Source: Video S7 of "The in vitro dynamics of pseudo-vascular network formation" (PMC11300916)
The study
The authors adapt an endothelial tube assay to cancer cell lines from brain, breast, head and neck, and skin. They film the cultures over time and measure the arrangement of the cells with image analysis, to study vasculogenic mimicry (vessel-like structures made by cancer cells rather than by endothelial cells).

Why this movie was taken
It is one of seven example movies, one per cell line; this one is the mouse melanoma line B16-F10. About 60,000 cells in 300 µl of endothelial medium (EBM-2) were seeded in a well of a 24-well plate coated with basement membrane extract. No drug is named for this movie; whether the solvent (0.01% DMSO) was present is not stated. Label-free phase contrast, 4x, in an Incucyte incubator microscope; grey levels only, no fluorescent marker. Single panel, field 4.34 x 3.25 mm, scale bar 1.00 mm. Images were taken every 1 h; the printed clock runs from 0 to 3 d 3 h. The paper notes that some images in its recordings had condensation or were out of focus and were left out of the analysis.

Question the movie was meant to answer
How are the cells arranged on the matrix, and does that arrangement change over about three days?

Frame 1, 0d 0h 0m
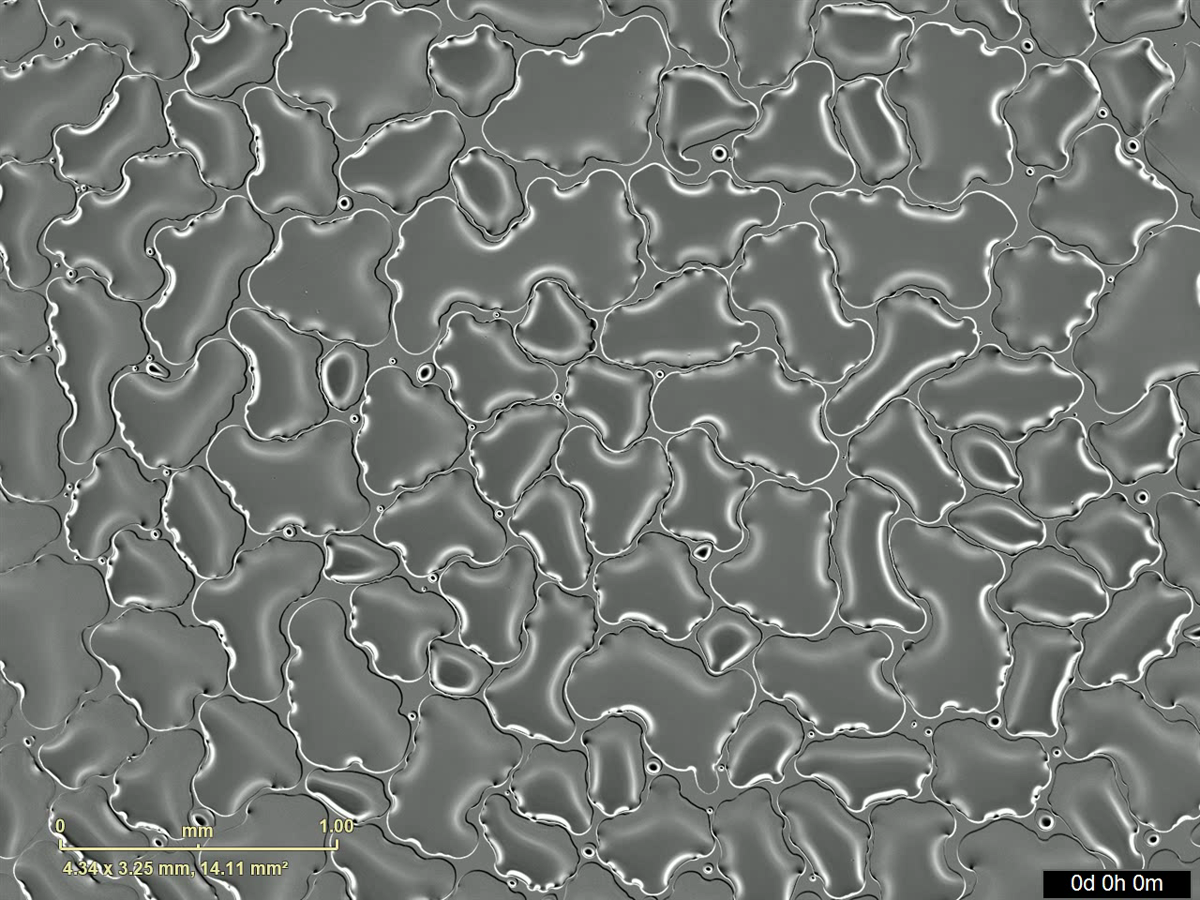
B16-F10 mouse melanoma cells have been seeded as a suspension onto basement membrane extract, a soft gel rich in laminin and collagen IV. Evenly settled, 60,000 cells in a 24-well plate would put roughly 4,000 to 5,000 in this field. Cells on such a gel normally sink, attach through integrins, and then pull on the matrix and on one another with actomyosin. Endothelial cells, and some aggressive tumour cells, use that traction and migration to gather into cords around empty spaces. Weakly adhesive or strongly cohesive cells may instead stay scattered or round up into clumps, and proliferation can later fill the gaps. The experiment asks which arrangement melanoma cells adopt in endothelial medium, and whether it lasts three days.

The cells' starting state cannot be read here. The closed, lobed outlines are mostly 200–600 µm across, whereas a rounded melanoma cell should be about 15 µm, and no network could have been built at time zero. They are almost certainly condensation droplets on a plate or lid surface, formed as the plate warms, and the mesh between them is not a tube network. The cells are probably freshly settled, rounded and still dispersed, but that is inferred from the protocol.

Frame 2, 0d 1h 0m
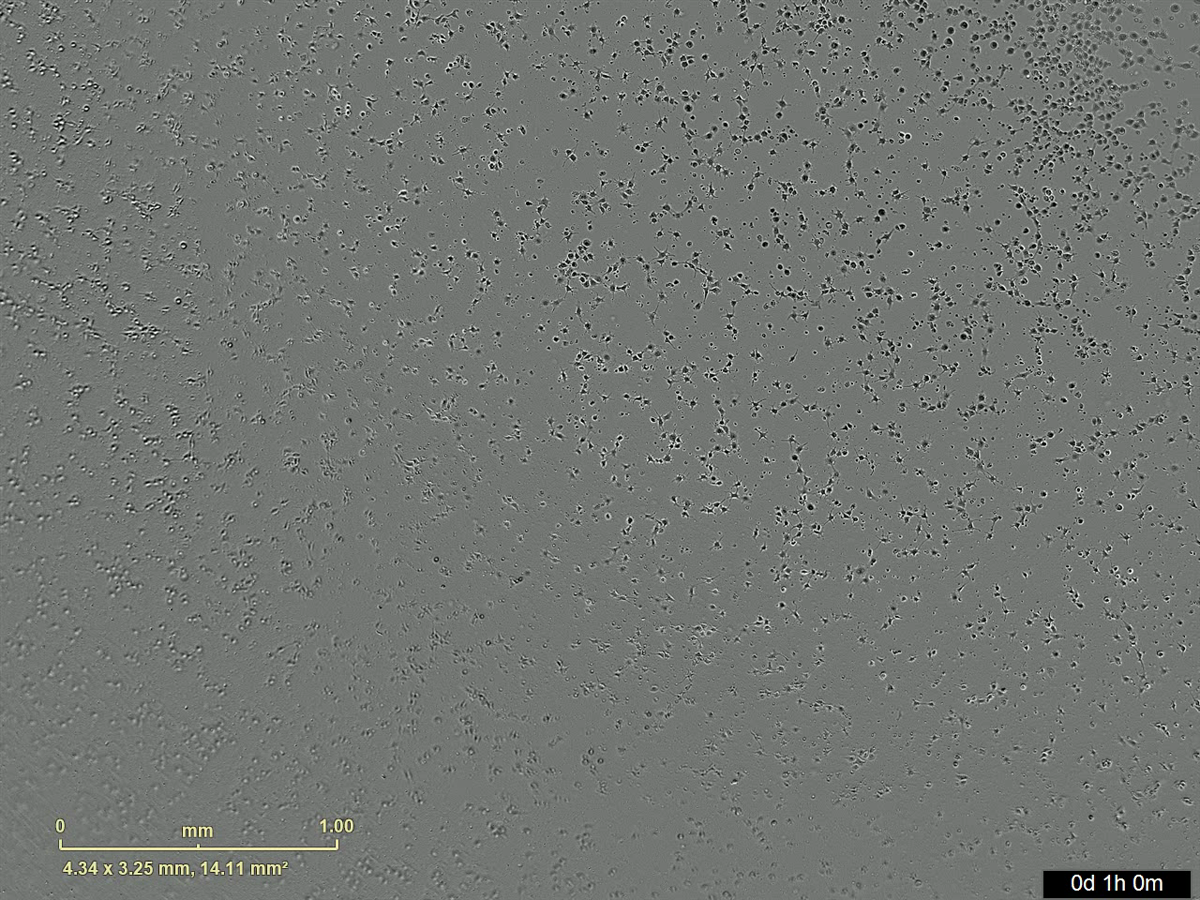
The melanoma cells have already attached to the matrix and begun probing it. Where focus is sharp, many bodies about 15–25 µm wide carry several thin, pointed protrusions, while others are still round. Such star shapes suggest actin-driven extensions gripping the gel, probably through laminin-binding integrins such as α6β1; laminin-1 contains several sites reported to support B16-F10 adhesion and migration (PMC2364181). Because the zero-hour cells were hidden, how fast they spread cannot be measured.

The population is still mostly scattered single cells and small groups. Some neighbours touch body to body or through their protrusions, making short, broken chains a few cells long, but no closed loops surround empty spaces. These chains could be early traction and contact, or simply cells that settled side by side. Cells are denser in one corner, probably from uneven seeding; the blurred regions probably reflect an uneven gel surface, so cell shape there is unreliable. The mesh's complete disappearance supports condensation.

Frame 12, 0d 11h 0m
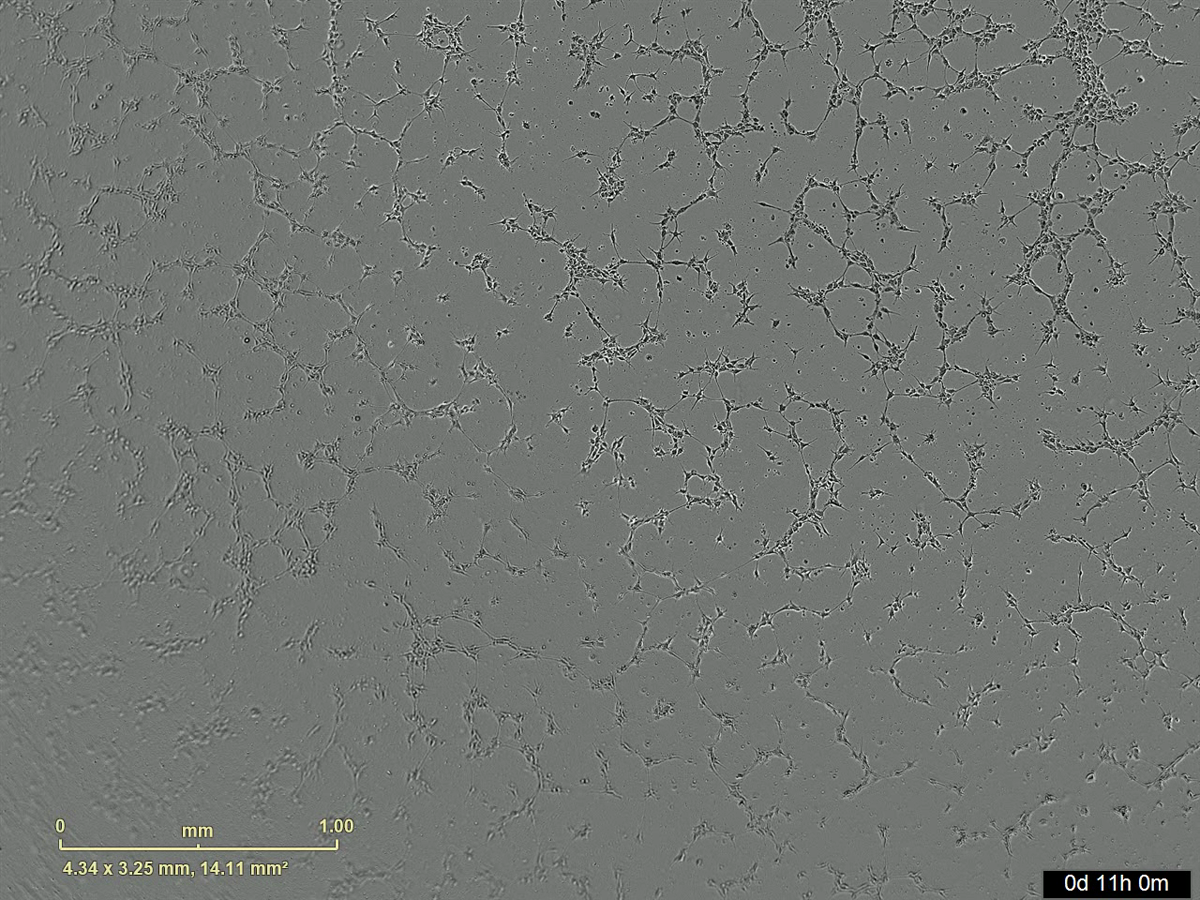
The melanoma cells have pulled themselves from a scatter into a branching but incomplete network. The change is fastest early: by 3 h most cells have spread into spiky shapes and joined short chains, and by 6 h these have merged into cords around cleared spaces. From about 8 h the main cords and loops largely keep their places, with only local joining, thickening and breaking. Several loops, mostly about 100–230 µm across inside, have closed where cells are dense, while sparser areas hold open arcs and isolated clusters.

The emptying gaps point to cells moving together rather than dividing, since a few hours is too short for growth to do this. Actomyosin traction probably tensions the gel between neighbours, guiding migration, and cell–cell adhesion then holds the contacts. Straight, thin processes bridging clusters fit that tension, but gel deformation is not visible. Small round bodies left in the gaps are probably unattached or dying cells, or debris. These are multicellular cords; nothing here shows a lumen.

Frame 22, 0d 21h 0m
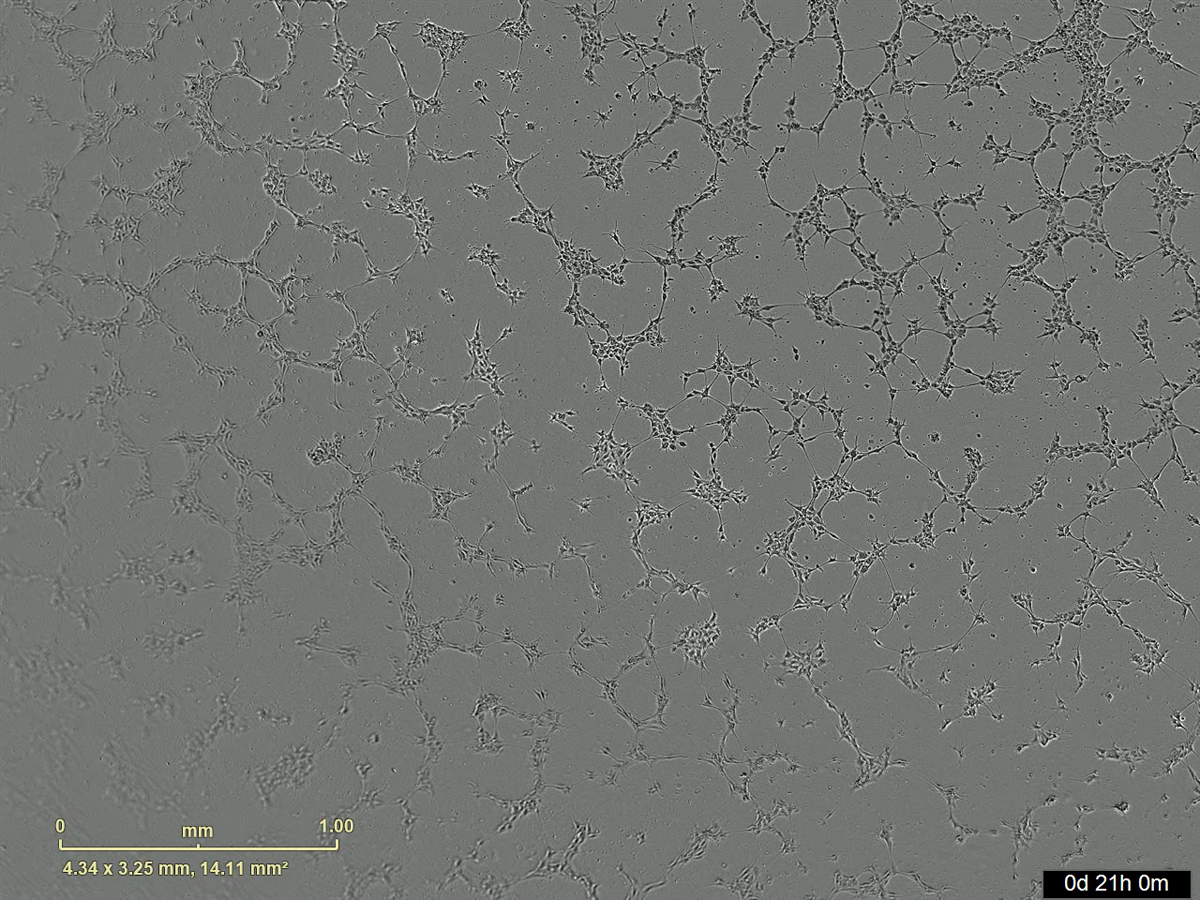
The melanoma network is now slowly remodelling rather than being built anew. Most major cords stay recognisable over these ten hours, while their cells gather into thicker junctions and more compact, spiky clusters. One small loop in the dense region narrows and collapses into a single cord by about 16 h, yet neighbouring loops persist, and in the middle of the field an open arc draws into a nearly closed loop about 250 µm across inside. Loops are therefore both lost and gained.

Long, straight processes still span the gaps, consistent with cords under tension. Continued actomyosin pulling would shorten weak links and merge close neighbours, while well-anchored junctions hold. Division may also be thickening the cords, since B16-F10 usually grows fast, but single divisions cannot be resolved here. The gaps are not being filled, so any new cells seem to stay within existing structures. Sparser areas remain fragmented, probably because clusters there are too far apart to connect.

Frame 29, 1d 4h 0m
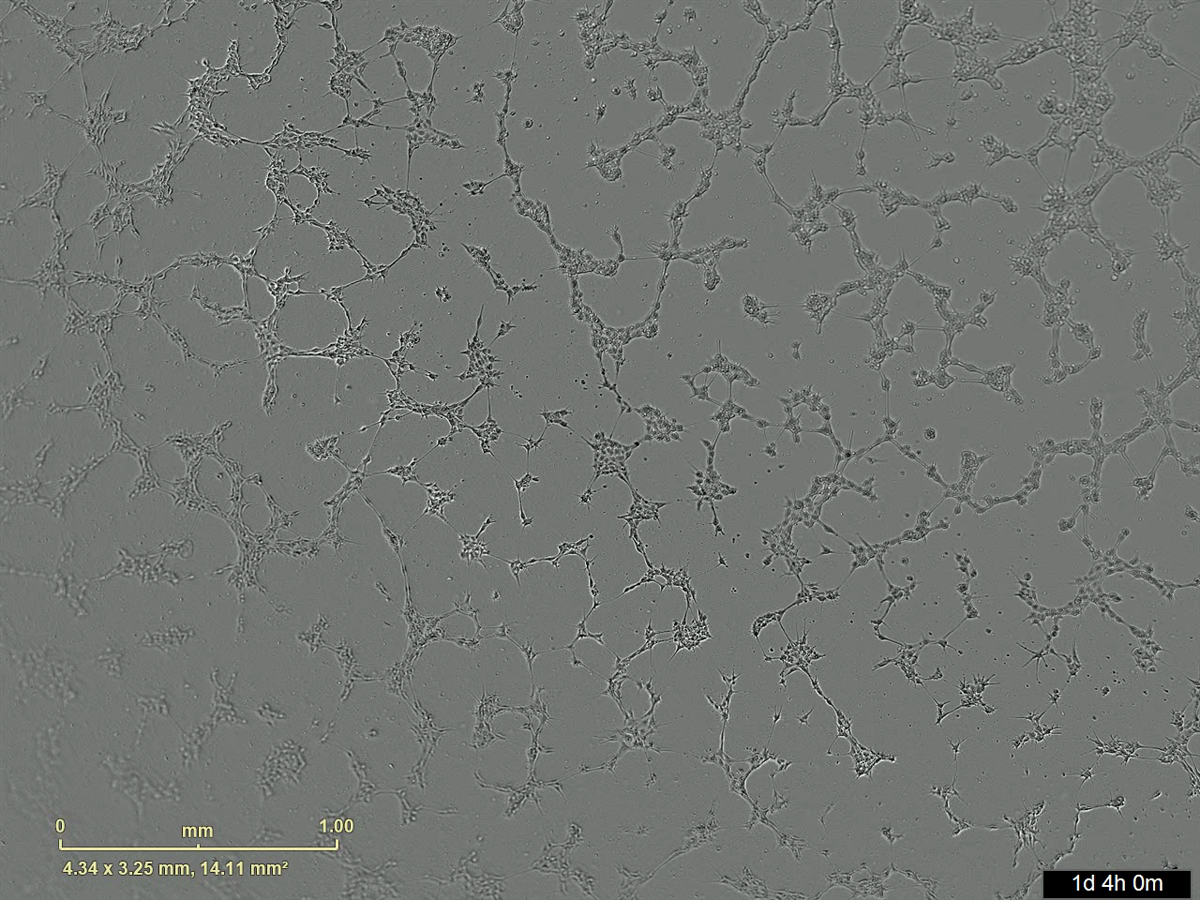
The melanoma network is simplifying: cells gather into tighter cords and clusters, meshes are lost where cells are dense, and a few short gaps are still bridged. Enclosed spaces in the best-focused part roughly halve between 21 and 27 h, as small meshes merge into thicker cords and fine links disappear, and cells cover less of the gel. Below the large U-shaped loop in mid-field, fine processes already cross to the nearest cluster by 22 h, and by 25–26 h a few cells line up along them. By 28 h the curved chain farther down has also met a formerly separate cluster, giving a nearly continuous string about 1 mm long.

Contraction and short-range migration probably drive both changes, with tensioned processes or gel between neighbours guiding cells into the gaps. Division may add cells, but the open spaces remain clear, so growth has not overrun the pattern. The sudden rounder, smoother look of cells in the dense region at 28 h coincides with a focus shift and is not evidence that they are rounding up or detaching.

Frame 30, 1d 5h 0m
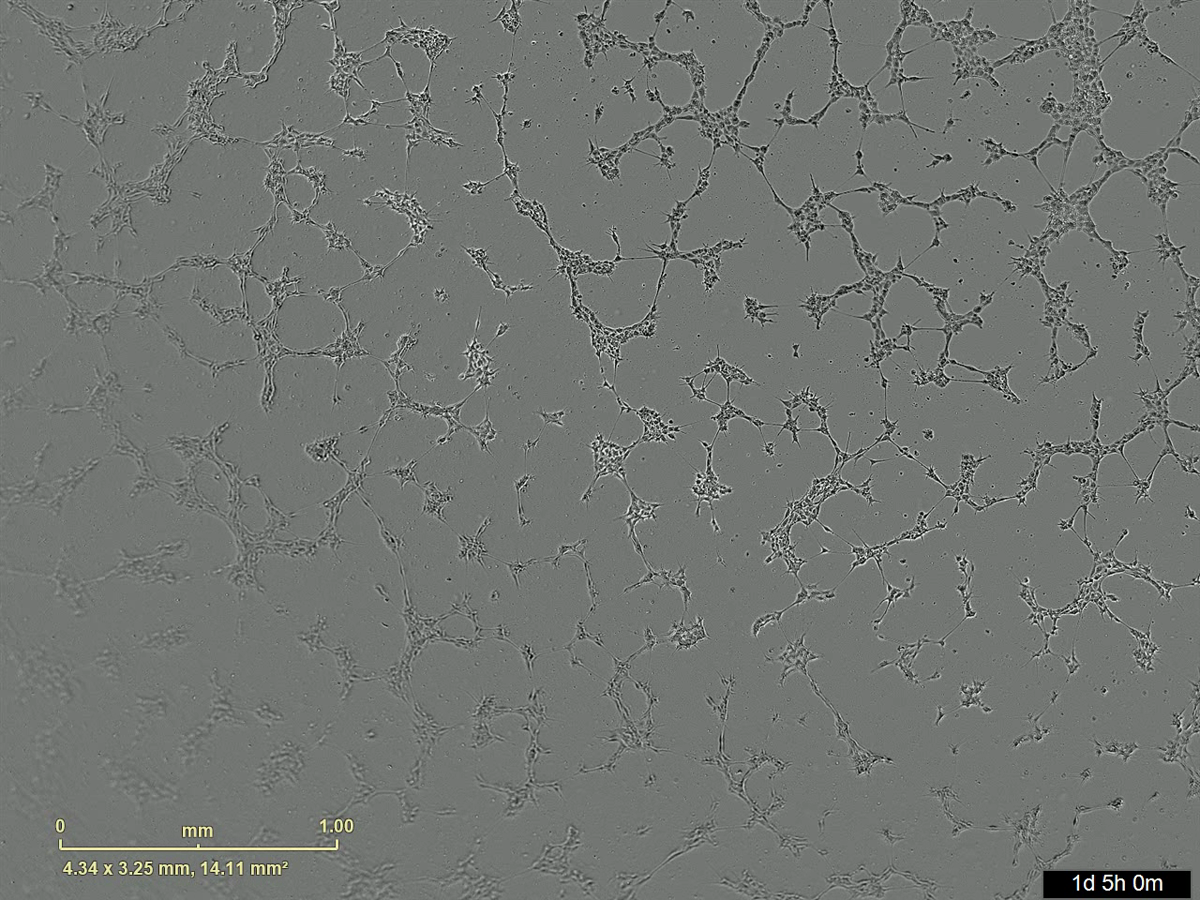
The melanoma network holds its layout over this hour, so remodelling is now slow compared with the first day's assembly. The U-shaped loop in mid-field, the fine process across its mouth and the small bridge of cells below it all persist. That bridge has now held cells for about four hours, along processes that were there earlier, which suggests an attachment rather than a passing contact, probably relying on both cell–cell adhesion and grip on the gel. Its upper end is only fine strands, so it may be a weak point. Gaps remain open, with no sign of growth spilling into them.

Cells in the dense region look sharply outlined and spiky again as focus returns there, which supports the earlier reading that they had not rounded up or detached. Their many fine protrusions suggest they are still gripping the matrix and probably keeping the cords under tension. Some thin links among the sparser clusters have become hard to see, but focus has softened there, so this cannot be counted as breakage.

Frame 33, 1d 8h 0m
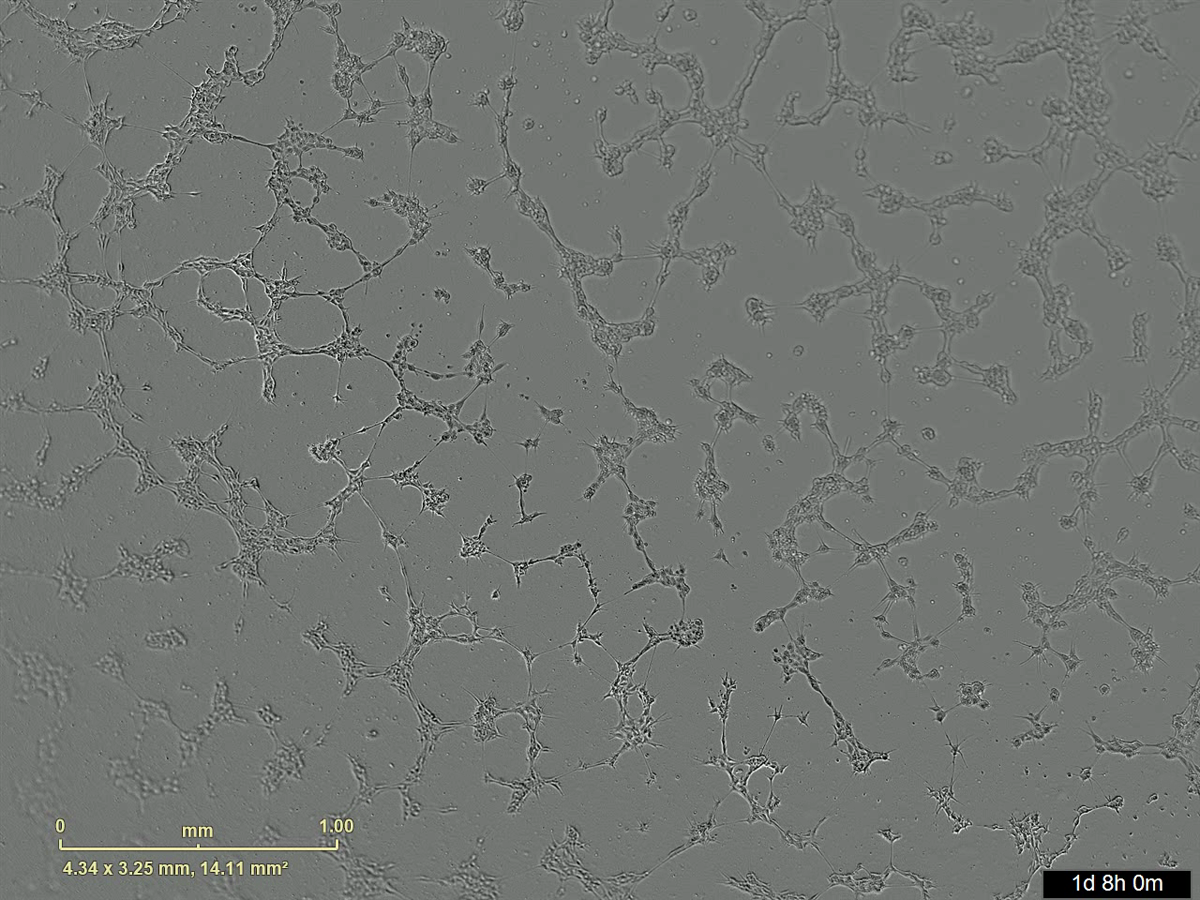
The melanoma network keeps its main layout while neighbouring clusters make a few more short-range connections and some older ones thin. Left of the large U-shaped loop, a file of cells that reached only partway from a small cluster toward a spiky neighbour at 28 h now spans the gap, enclosing a small space above the older cord. Softer focus in between hides the order of contact, but both ends are clear at 32 h. Below and to the right of the loop, a lone cell holds fine processes to two clusters by 31 h, beside a direct process between them. Tension along such contacts probably guides cells across.

Meanwhile the right side of the U-shaped loop is thinning from a file of cells to a few spindles on a fine process, and the upper part of the bridge below it is down to one small cell and fine strands. Their cells are probably being drawn into the larger groups at either end. Gaps remain open, so growth is still confined to the cords. The rounded look of dense-region cells is again a focus effect, not detachment.

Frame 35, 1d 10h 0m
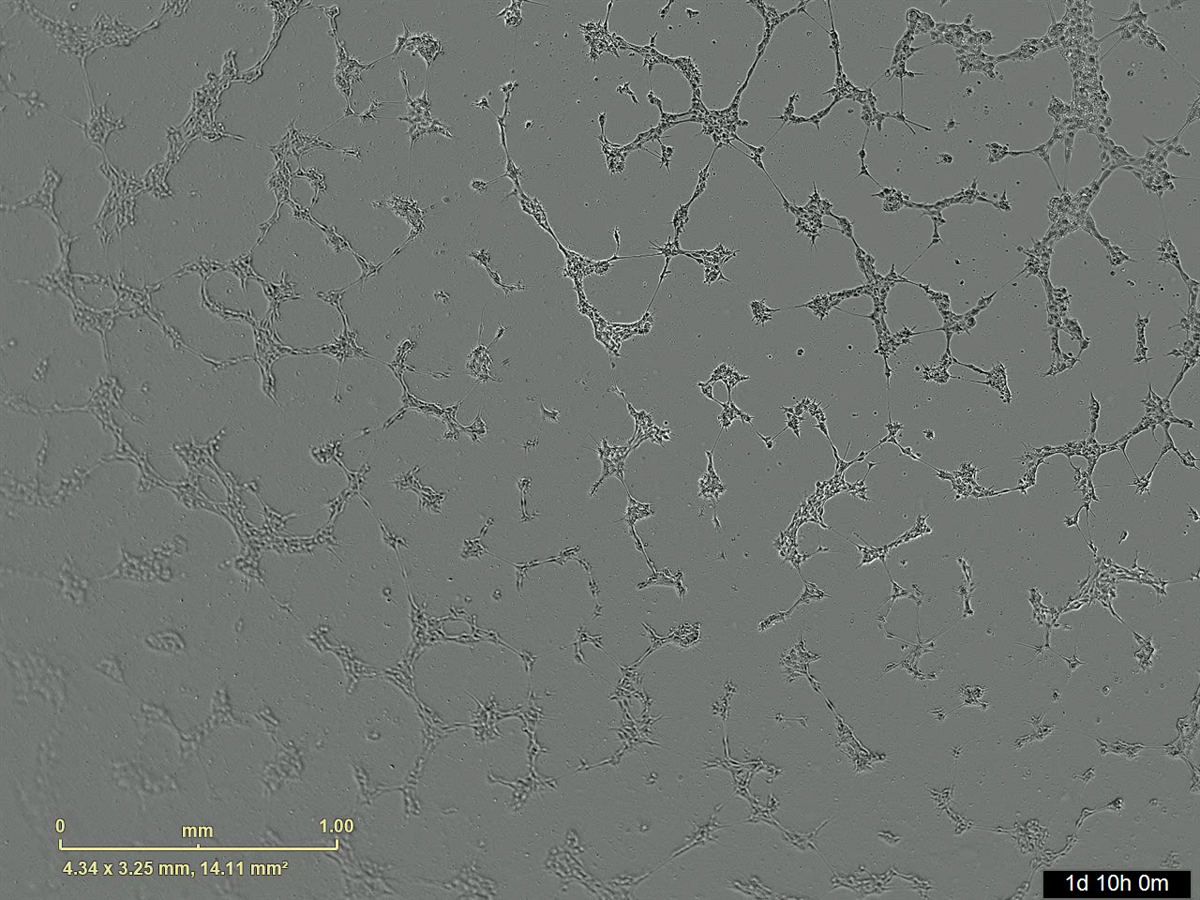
The melanoma network is stretching its thinnest links while thicker cords and junctions hold. The right side of the U-shaped loop has lost nearly all its cells and is now a single fine process to the branched cluster. The bridge below the loop thins in the same way: one small body remains near its top at 33–34 h, and only a faint strand still crosses. Below and to the right, the lone cell between two clusters has drawn out into a V tethered to both, while the direct process beside it is no longer seen.

Thinning suggests that pull from the clusters is exceeding the grip of one or two cells, which move toward larger groups. Weakening adhesion or matrix degradation could also contribute. Left of the loop, the new file of cells still joins the spiky cluster at 33 h; it looks interrupted at 34 h, but focus has left that area, so no break can be claimed. The process across the loop's mouth persists. Dense-region cells are spiky again in focus, so they had not detached.

